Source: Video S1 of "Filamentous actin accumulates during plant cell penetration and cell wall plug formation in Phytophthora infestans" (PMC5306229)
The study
The authors image the actin cytoskeleton live in the oomycete plant pathogen Phytophthora infestans during cyst germination, appressorium formation and plant cell penetration.

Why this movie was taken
It follows one hypha during formation of a cell wall plug, a wall-like partition across the hypha. The strain expresses Lifeact-eGFP (shown in grey), which labels filamentous actin; a limited unbound fraction faintly stains cytoplasm and nucleus. In this species, F-actin is known to form cables and dot-like cortical plaques. Single panel; the hyphal tip is outside the field, and the structure on the left is an adjacent appressorium (infection structure). Spinning-disk confocal maximum projections of Z-stacks, one every 30 s, clock 00:00 to 30:30 min. Scale bar 5 µm. No drug treatment is mentioned.

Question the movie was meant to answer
How are F-actin and the cytoplasmic signal distributed in the hypha around plug formation, and do they change over time?

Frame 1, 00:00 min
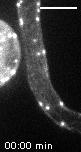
A hypha of *Phytophthora infestans* is a walled, tip-growing tube, known from other work to be largely undivided, with nuclei and organelles sharing one cytoplasm. Without regular cross-walls, germlings and older hyphae can seal off segments, often vacated ones, with plugs of wall material, keeping living cytoplasm on one side. Building a plug requires local delivery of membrane and wall-synthesising enzymes, and F-actin could guide that delivery, shape the ingrowing membrane or move the cytoplasm. The movie asks whether actin gathers at the plug site, and when relative to any loss of cytoplasm.

At the start, the hypha appears continuous, with no partition or transverse actin band. Its F-actin sits mainly in discrete plaques, most along the lateral cortex; the few that appear inside the tube may lie on its upper or lower surface, since the projection flattens depth. Lifeact also faintly outlines the cortex, but no long cables stand out. The weak signal filling the lumen, probably mostly unbound reporter, indicates cytoplasm on both sides of the stretch beside the appressorium, thinner toward the lower bend, perhaps because of vacuoles. The neighbouring appressorium is brighter and has its own plaques, consistent with denser cytoplasm or more reporter.

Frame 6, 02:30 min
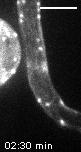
The hypha is beginning to assemble F-actin at one site along its length, probably the future plug site. Beside the lower part of the appressorium, Lifeact gathers first on the cortex facing away from it, gradually from about 01:00. By 02:30 a weaker patch lies on the opposite cortex, with a faint haze between them, suggesting an incomplete ring or band. The slightly rough cortex already present there at the start may have been its forerunner.

The new actin is diffuse, unlike the compact plaques, and probably arises by local filament nucleation or capture of short filaments. Plaques do not visibly stream toward it: most hold position within a fraction of a micrometre, though one lateral plaque nearby disappears between 01:30 and 02:00, so some contribution from disassembled plaques is possible. Cytoplasmic signal persists on both sides, so actin recruitment is not a response to an already emptied segment. No wall or membrane ingrowth is visible yet.

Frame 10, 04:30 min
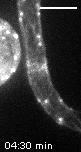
The hypha now joins its two cortical actin patches into a band spanning its full width. A faint bridge is visible by 03:00 and a thin, uneven line by 03:30. By 04:00 to 04:30 the band is broader and grainy, about 1 µm along the hypha, and still strongest on the cortex facing away from the appressorium. The projection cannot separate a cortical ring, whose near and far arcs would overlie the lumen, from actin crossing the interior. The changing texture suggests that filaments are still being added and rearranged, perhaps to guide vesicles carrying membrane and wall-synthesising enzymes.

Wholesale recruitment of plaques looks less likely: the nearest pair persists and creeps roughly half a micrometre away from the band, the lowest plaque shifts about as far toward it but stays distant, and the rest hold their sites. The hypha shows no clear constriction, and cytoplasmic signal remains on both sides, so the actin band precedes any visible sealing or emptying. Faint lengthwise strands beside the appressorium may be thin cables, but are barely resolved.

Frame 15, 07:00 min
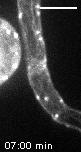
The hypha is widening its actin band into a zone rather than tightening it into a thin ring. Lifeact now spans nearly 2 µm along the tube, up from about 1 µm, as a grainy mesh that remains strongest on the cortex facing away from the appressorium. The mesh changes texture from frame to frame, consistent with filaments turning over. A broad mesh fits scaffolding of wall and membrane delivery over some length better than a purely contractile ring, and the hypha shows no clear narrowing, but an ingrowing wall would be unlabelled.

Plaques still do not converge on the band. Instead, those on both sides move the same way along the tube, toward the upper segment: the nearest pair by 0.5 to 0.8 µm, the lowest plaque by a similar distance, those between by less. Because plaques of this species have been described as immobile (title cited in PMC9187236), a slow shift of the cortex or of the whole cytoplasm is more likely than independent plaque movement.

Lengthwise strands, now clearer beside the appressorium, are probably F-actin cables, although cytoplasm squeezed between vacuoles could look similar. Cytoplasmic signal persists on both sides, so neither segment has emptied.

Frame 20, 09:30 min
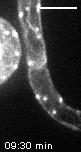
The hypha keeps remodelling its actin band instead of steadily widening it: the mesh narrows by 07:30, becomes a thin, nearly straight line across the tube at 09:00, then is a grainy zone about 1.4 µm long again by 09:30. The broadening I described at 07:00 was therefore one phase of a fluctuating structure. Rapid filament turnover or a changing tilt of a ring or sheet could explain this. At the band's lower edge the labelled lumen is now slightly pinched, about 2.5 µm across against 2.9 above and over 3 below, a possible first sign of ingrowing wall or membrane.

Actin also shifts its weight around the circumference. A compact focus strengthens from 08:00 on the appressorium-facing cortex, now the brightest part of the band. It brightens roughly in place, with no plaque seen arriving, so local assembly is likely, although it could be a new plaque.

The band itself has crept about 0.6 µm toward the upper segment since 04:30, and plaques above and below continue the same way, as expected if cortex and cytoplasm shift together. An oblique strand meeting the upper pair is probably a cable. Cytoplasmic signal persists beside the band, but in the far bend it falls by nearly half, leaving outlines around a dark lumen; cytoplasm may be withdrawing there, or a vacuole enlarging.

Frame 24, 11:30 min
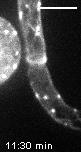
The hypha is now concentrating its actin band. The broad, grainy mesh still present at 10:00 gives way by 11:00 to a brighter belt, and by 11:30 to a continuous arc roughly 0.9 µm thick, bowed toward the lower segment and strongest on the cortex facing away from the appressorium. The focus that dominated the opposite cortex at 09:30 has dwindled by 10:00, so it was a passing concentration rather than a lasting part of the band.

The brightening suggests that filaments are being compacted, newly assembled, or both. The pinch just below the band deepens to about 2.3 µm, with a step on both sides, so the bowed actin may line membrane at an ingrowing plug, although the near arc of a tilted ring would look similar.

Plaques again do not feed the band: they keep creeping toward the upper segment, as the band does. Several micrometres above the band, the upper segment's diffuse Lifeact is now about a quarter brighter than at 07:00, while the far bend stays dim. Cytoplasm moving up the tube would do this, though more cables could add to it. Signal persists on both sides next to the band, so recruitment intensifies before the neighbouring lower segment empties.

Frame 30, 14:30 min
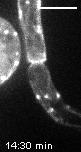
The hypha is now probably growing its plug inward from the wall. The notches on both sides deepen, so the labelled lumen just below the band narrows from roughly 2.3 to 1.9 µm and the lower segment gains rounded shoulders. An unlabelled wall collar would look like this, as would membrane pulled inward; the opening is still bridged by a bright neck of signal.

F-actin flickers between grainy and compact, then by 14:30 forms a continuous, more even cup whose arms run up the cortex of the upper segment. It thus lies on one side of the notch, suggesting that the upper segment supplies most of the plug-building machinery. Plaques still do not join it.

The two segments are also diverging. Diffuse Lifeact between the plug and the upper plaques rises by about a quarter over this interval, while the appressorium does not brighten. In the bend, the lumen loses most of its remaining signal, leaving thin cortical lines. With plaques on both sides and the cup all still creeping toward the upper segment, bulk withdrawal of cytoplasm from the bend is likely, although an enlarging vacuole could push it the same way.

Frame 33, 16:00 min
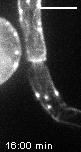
The hypha keeps its actin at the plug but flattens the cup into a thinner, straighter plate, roughly 0.7 µm thick by 16:00. The arm on the appressorium-facing cortex fades after a brief focus at 15:00, while the opposite arm persists. F-actin still lies on the upper segment's side of the step, as expected if it lines the membrane against a growing plug. The passage below it narrows further, to about 1.7 µm, but a neck of signal still crosses it, so closure is not complete.

The lower segment's signal and appressorium-facing outline dip just below the plug from 15:30 to 16:00, on top of a slow decline of roughly a quarter since 07:00. Over the same time the upper segment brightens and the appressorium holds, arguing against bleaching and for cytoplasm leaving the lower side; an enlarging vacuole could also contribute. Its plaques remain bright, so it retains organised cortical actin; two shift slightly toward the plug, still the direction taken by those above.

In the bend, the cortical lines separate again and oblique strands reappear, so vacuoles are probably being reshaped there, but the lumen between them stays nearly empty.

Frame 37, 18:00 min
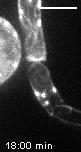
The hypha has narrowed the passage at its plug but has probably not yet closed it. From 16:30 the lower segment rounds into a dome beneath the actin plate, with dark notches at both edges where unlabelled wall may have grown in. Between them a funnel-shaped neck of signal, about 1.5 µm wide after blurring, still joins dome and plate at 18:00. Its width no longer shrinks, but its signal drops by about a third, as if the channel is thinning or its contents are leaving.

F-actin still lines the upper segment's side, thickening toward the appressorium-facing edge by 18:00, while the opposite cortical arm fades; actin is thus increasingly confined to the plug face. Crossing strands sharpen above it at 18:00, probably cables, but none clearly reaches the plate.

The lower segment has not emptied. Its appressorium-facing outline returns by 17:00 and signal persists, so the dip I noted at 16:00 was largely transient, whereas the upper segment's diffuse signal climbs further. Plaques below shift up to about 0.7 µm toward the plug, remaining some 4 µm or more away, while those above move away from it: one common movement, perhaps of retracting cytoplasm.

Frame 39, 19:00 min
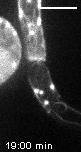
The hypha is now probably sealing the last of its passage. The neck between plate and dome fades from 18:00 to 19:00 and is only a trace by 19:00. Within the same minute the lower segment's diffuse signal drops by about a third, while the upper segment's reaches its highest level so far, roughly half above its starting value. The appressorium does not change in step, so bleaching cannot explain this; a last movement of cytoplasm into the upper segment fits better.

F-actin stays on the upper segment's face of the plug but starts to loosen, or enters another low phase. The appressorium-facing concentration seen at 18:00 becomes diffuse by 18:30, and by 19:00 a slightly weaker, more even line remains.

Above the plug, the crossing strands fade while a new focus appears at 18:30, joined by a second at 19:00, roughly 3.5 and 4.5 µm away. These are probably newly assembled plaques on the near or far cortex, perhaps using cable actin.

The lower plaques still move 0.3 to 0.5 µm toward the plug. A curved strand in the bend probably outlines a reshaping vacuole.

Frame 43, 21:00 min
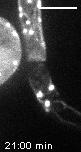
The hypha is dismantling the actin at its plug just as the two sides separate. The plate loosens into a grainy layer by 20:00, thins to a weak line by 20:30, and by 21:00 is only a little brighter than the cytoplasm above it, the lowest since the band became compact. No rebound follows within the interval, suggesting that actin is released as wall building ends. By 20:30 the neck is gone and signal drops sharply across the full width, as a complete partition would look, although a fine pore could remain hidden.

The upper segment gains a third plaque, faint at 19:30 and distinct by 20:00, beside the earlier two. Its diffuse signal now falls from its peak, so Lifeact may be moving onto the new plaques or deeper into the segment; no material visibly travels between plate and plaques.

The lower segment's diffuse signal next to the plug levels off at about half its early value, while the appressorium stays bright. Its paired plaques merge, or overlap in projection, by 20:30. After some 20 minutes of creeping toward the plug, its plaques stop and begin to turn back by 21:00, a change of direction that fits mechanical separation from the upper segment.

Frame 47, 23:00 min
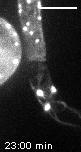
The hypha leaves its plug largely free of dense actin, with the two sides remaining unlike. A weak, slightly arched line persists on the upper segment's plug face at 21:30 to 22:00, but by 23:00 it barely exceeds the cytoplasm. The partition still marks a sharp signal boundary, as expected if wall now maintains it, though sealing remains unproven.

The upper segment assembles a fourth plaque in place, about 2.5 µm from the plug: a faint speck at 21:00 is compact by 21:30 and hardly moves. The appressorium also gains a plaque, distinct by 22:30, so I would weaken my earlier idea that plug actin feeds new plaques; general cortical turnover may suffice. The upper segment's diffuse signal stays below its 19:00 peak.

The lower segment holds its low diffuse signal, while thin strands emerge between plug and plaques by 22:30 to 23:00. These may be cables exposed by thinned cytoplasm, or cytoplasm squeezed between enlarging vacuoles. Its plaques stay bright, so organised actin persists, but they now move 0.3 to 0.8 µm away from the plug, continuing the reversal; the segment's contents may be retracting from the partition.

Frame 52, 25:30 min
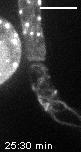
The lower segment is dismantling its actin plaques while the plug stays as a boundary. The plaque on the side away from the appressorium shrinks first, by 23:30. The merged pair opposite dwindles through 24:00 to 24:30, and the lowest loses its compact form by 25:00. They fade near their sites instead of migrating to the plug, leaving one small focus and a ragged cortical mesh by 25:30. Plaques persist in the upper segment and appressorium, so bleaching is unlikely; this one-sided change suggests separate control across a largely sealed plug, but does not prove it.

As the plaques vanish, strands in the bend brighten. Released actin may be joining cables, or freed Lifeact may be labelling existing ones.

Below the plug, patches and curved outlines return, probably cytoplasm around reshaping vacuoles, so the thinning seen earlier is not steady emptying. From 24:00 a dark gap, probably wall, separates these outlines from the upper segment. The upper segment's diffuse signal is back near its starting level by 24:30, so its earlier enrichment was temporary. Its lowest plaque creeps about 0.8 µm away from the plug.

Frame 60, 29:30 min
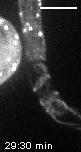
The lower segment keeps reshaping its remaining cytoplasm behind a persistent plug and does not rebuild its actin plaques. Its signal draws into a winding strand below the plug and an oval outline in the bend, visible by 26:00 and clearer later, while the appressorium-facing outline fades and dark spaces open between. Enlarging vacuoles probably squeeze cytoplasm and any cables into these strips. The ragged mesh of 25:30 fades too. One small focus dims slowly, and another on the opposite edge, distinct from 26:00, is brightest at about 28:30, but neither matches a bright plaque.

F-actin on the upper segment's plug face still flickers weakly: a line is visible at 27:30, nearly merges with the cytoplasm at 28:00, returns at 28:30 to 29:00, then weakens by 29:30. The plug boundary survives each low, so dense actin is probably no longer needed to hold it.

The upper segment retains its plaques. One cortical plaque near the appressorium regains brightness by 26:00, and another moves about 0.7 µm away from the plug, making a cluster of three, so cortical remodelling continues there.

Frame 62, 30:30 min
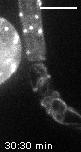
The hypha ends the movie with two unlike compartments: an upper segment still assembling and removing actin plaques, and a lower one with reshaping cytoplasm and no bright plaques. Just above the plug, the upper segment forms a new focus at 30:00, about 1 µm from the partition. It stays in place and brightens by 30:30, though still weaker than its neighbours, so it is probably a nascent plaque rather than a return of the plug band. Within the cluster of three, one plaque disappears by 30:00, while another dims and then recovers, consistent with local turnover.

The plug face carries only a faint line, yet the boundary persists, supporting a wall that no longer needs dense actin.

In the bend, the lower segment's oval outline closes into a ring around a dark space, probably cytoplasm around a vacuole. The small focus on its outer edge opens into a dim loop, so it was probably not a plaque. Signal remains there, so emptying is incomplete: actin assembly and loss at the plug both preceded any full clearance.

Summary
*Phytophthora infestans* hyphae are known to lack regular cross-walls but can seal off segments with wall plugs. Here F-actin assembles at the future plug site before any visible partition. It appears on one cortex from about 01:00 and spans the tube by 03:00 to 04:30. Its texture and width then fluctuate, consistent with filament turnover, until it concentrates at 11:30, forms a cup by 14:30 on the upper segment's side and flattens into a plate by 16:00. Just below it the labelled lumen narrows from about 3 µm to 2.5 by 09:00 and 1.5 by 16:30, probably around ingrowing, unlabelled wall. A central neck persists to 18:30 and is gone by 20:30, as the plate fades; the boundary then persists without dense actin. Actin probably guides wall and membrane delivery and is released once the partition supports itself. Until about 20:00 the band and the plaques on both sides all creep toward the upper segment, fitting bulk retraction of cytoplasm; the lower plaques then turn back. Afterwards the upper segment keeps turning over plaques, whereas the lower loses its bright plaques between 23:00 and 25:30 and its remaining contents draw into strands and loops around probable vacuoles.

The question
Largely. F-actin changes from scattered plaques (00:00) to a fluctuating band (04:30, 09:30), then a plate (16:00), and is mostly gone by 23:00. Plaques do not visibly feed it. Cytoplasmic signal starts on both sides and remains so while the band forms, then redistributes. The far bend dims from about 08:00. The lower segment declines by about a quarter by 16:00, falls sharply at 18:00 to 19:00 to about half its early level, and is patchy by 30:30. The upper segment instead brightens, by about half or more near the plug at 18:30 to 19:00, and returns to its starting level by 24:30. The appressorium shows neither trend, so bleaching is not the cause. Thus actin recruitment precedes cytoplasmic loss beside the plug, though clearance is incomplete. Wall and membrane are unlabelled, so closure, probably between 19:00 and 20:30, is inferred, and this is one hypha without its tip in view.

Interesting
First, the plug's actin lies on the upper segment's face (14:30 to 18:00), the side that gains diffuse signal, so the segment receiving cytoplasm may supply most of the building machinery. I am fairly sure of the asymmetry and the common movement, less of their meaning. Wall and membrane dyes with labelled secretory vesicles or glucan synthase, and a soluble cytoplasmic marker, could test it, as could actin depolymerisation before or after band formation.

Second, lower-segment plaques become fewer but brighter by 23:00, then vanish while the upper segment's plaques persist. Merging, or slowed turnover in a failing compartment, could explain this; overlap in projection is possible. I am confident of the loss, unsure of the cause. Photobleaching recovery of plaques on each side, with a viability dye, would help.

Third, the lower segment's late loops (30:30) could reflect vacuole expansion or a protoplast shrinking and degenerating. I favour vacuoles, with low confidence. Tonoplast and plasma membrane markers would distinguish these, and photobleaching one side would test sealing.

